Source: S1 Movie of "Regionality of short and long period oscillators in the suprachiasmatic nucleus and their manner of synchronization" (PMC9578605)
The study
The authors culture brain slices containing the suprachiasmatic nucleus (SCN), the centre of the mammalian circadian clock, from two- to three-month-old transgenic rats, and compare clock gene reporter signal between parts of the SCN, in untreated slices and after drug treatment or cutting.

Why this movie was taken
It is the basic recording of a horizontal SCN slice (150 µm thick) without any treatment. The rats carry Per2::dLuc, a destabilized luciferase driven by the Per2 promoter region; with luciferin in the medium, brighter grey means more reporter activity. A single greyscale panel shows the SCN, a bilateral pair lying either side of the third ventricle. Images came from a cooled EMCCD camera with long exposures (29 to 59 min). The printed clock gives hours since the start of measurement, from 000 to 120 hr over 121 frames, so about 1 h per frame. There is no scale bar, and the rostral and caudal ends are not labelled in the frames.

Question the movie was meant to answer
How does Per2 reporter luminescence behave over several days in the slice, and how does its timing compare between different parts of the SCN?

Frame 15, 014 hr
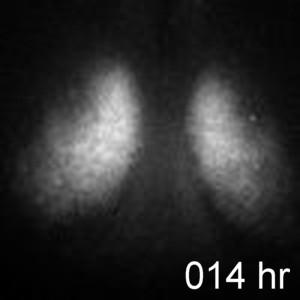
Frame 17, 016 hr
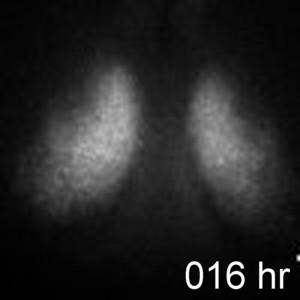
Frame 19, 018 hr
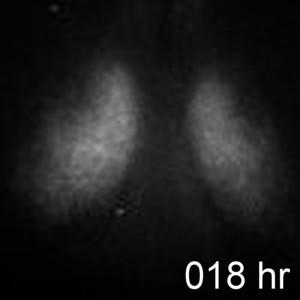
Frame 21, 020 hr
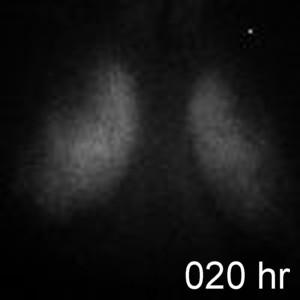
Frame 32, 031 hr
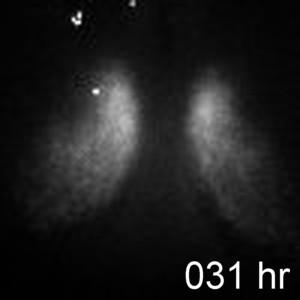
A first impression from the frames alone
Untreated slice keeps a fixed phase order: near-midline end leads, splayed end trails, in both nuclei over five cycles. Seen: near-midline luminescence peaks at about 9, 34, 58, 83 and 107 hr. The mid-nucleus follows 1-4 h later and the splayed end is last (about 11, 37-38, 62-63, 87-88, 112 hr). At 24-25, 50-51, 74-75 and 99 hr the near-midline end has turned up while far cells are dim or still falling, which amplitude differences or luciferin loss alone cannot produce. Both nuclei show the same order. Inference: a stable long-axis phase gradient, or regional oscillators, exists without drug or cut. The frames do not say which end is rostral.

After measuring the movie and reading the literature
Clock wave across brain slice, already reported
In one untreated slice of the rat brain's clock centre, the end nearest the midline peaks first and the outer end last in all five daily cycles on both sides, as the source paper itself plots, and the delay widens after the first day rather than staying fixed.

The suprachiasmatic nucleus keeps daily time through thousands of coupled cells that do not all peak together. The first reader noticed that in an untreated rat slice the part near the midline brightens first and the outer end last. This rests on one slice; no second untreated movie exists, so repetition between animals cannot be tested here.

Within the slice the order is secure. Tip precedes middle and middle precedes outer end in all 18 peaks and troughs counted, five peaks and four troughs in each nucleus, and tip leads outer end in 200 of 200 shifted ROI placements per nucleus. Left near-midline peaks fall at 9.4, 34.5, 57.9, 83.2 and 106.9 h, outer peaks at 11.1, 37.0, 62.0, 86.9 and 111.7 h. A dimmed copy of the leading trace gives only scattered lags, drift is 3 pixels or less, and removing scattered light lengthens the lag.

Two corrections apply. The gradient is medial-to-lateral as well as lengthwise, in 9 of 10 maps; right cycle 1 is the exception. And the lag is not constant: it goes from 2.5 to 5.7 h on the left and 2.0 to 4.8 h on the right. The first peak is slightly saturated, and without it the growth stands on the left but includes zero on the right, where the lag also falls between cycles 3 and 4. So both nuclei widen after day one, but continued widening is shown in one of two.

With forskolin the order is the same in both nuclei, and the lag drifts to about 12 h, although early tip peaks there are saturated.

The source paper reports the finding outright. It cites this movie for a caudal-to-rostral, medial-to-lateral wave in four slices and plots it in Fig 1C-F, which identifies the leading end as caudal. Coronal slices, cutting and forskolin reveal a shorter caudal period. Regional oscillators under incomplete coupling are therefore the likeliest cause, but this movie does not test cause, and settling into a new locked pattern remains possible. The paper is divided on the widening: vehicle periods do not differ (Fig 3B) and phases are called maintained, yet vehicle phase spread rises in Fig 3D, S2 Fig B shows short caudal periods, and the Discussion admits desynchrony without drug.

In mouse, a similar order was largely maintained over three cycles; in rat, a recurrent wave of about 5 h is known. What remains is a cycle-by-cycle lag for one slice. The observation is real, and it is the paper's own first result.

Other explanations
1) Amplitude, luciferin loss or display scaling (about 0.02). Against: a scaled copy gives no consistent lag; undetrended troughs, unsaturated, keep the order in 8 of 8. For: cycle 1 is slightly saturated, so its lag is least certain.
2) Scattered light (about 0.03 for the order, 0.1 for part of the widening). Light between the nuclei is about 0.2 of the bright ROI. Against: removing it lengthens every lag and the widening remains.
3) Drift or flattening (about 0.03). Against: 3 px or less; 200 of 200 jittered ROI placements agree.
4) Settling from the in vivo phase pattern to a wider, then locked, culture pattern (about 0.3). For: right nucleus flat after cycle 3, slope without cycle 1 includes zero. Against: left slope without cycle 1 excludes zero. Five cycles cannot decide.

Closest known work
Nearest: PMC9578605 (opened; source). Same order, same movie. Left over: only a cycle-by-cycle lag for this slice.
PMC3017566 (passages opened): adult PER2::LUC mouse, coronal and horizontal slices. Central and caudal slices peak about 1 h before rostral; rostrocaudal differences also in horizontal slices; regional differences largely maintained over three cycles. Differs in species, lag, and little change with time.
PMC3162606 (passages opened): rat SCN slice, recurrent phase wave, maximum difference about 5 h. Differs: described across the dorsomedial SCN; no caudal-rostral axis in the passages read.
Not opened, abstract only: PMC5557852 (posterior oscillating region in horizontal mouse slices); PMC4759822 (early postnatal phase wave not a fixed property).

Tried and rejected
Rejected as causes of the order: saturation, repeated frames, detrending, amplitude null, scatter, drift, choice of ROI. Rejected: a lag of constant size across all five cycles. Weakened on checking: steady growth in both nuclei; the right nucleus does not show it once cycle 1 is left out. Not possible: a second untreated slice, a slice from the opposite face, a longer recording.

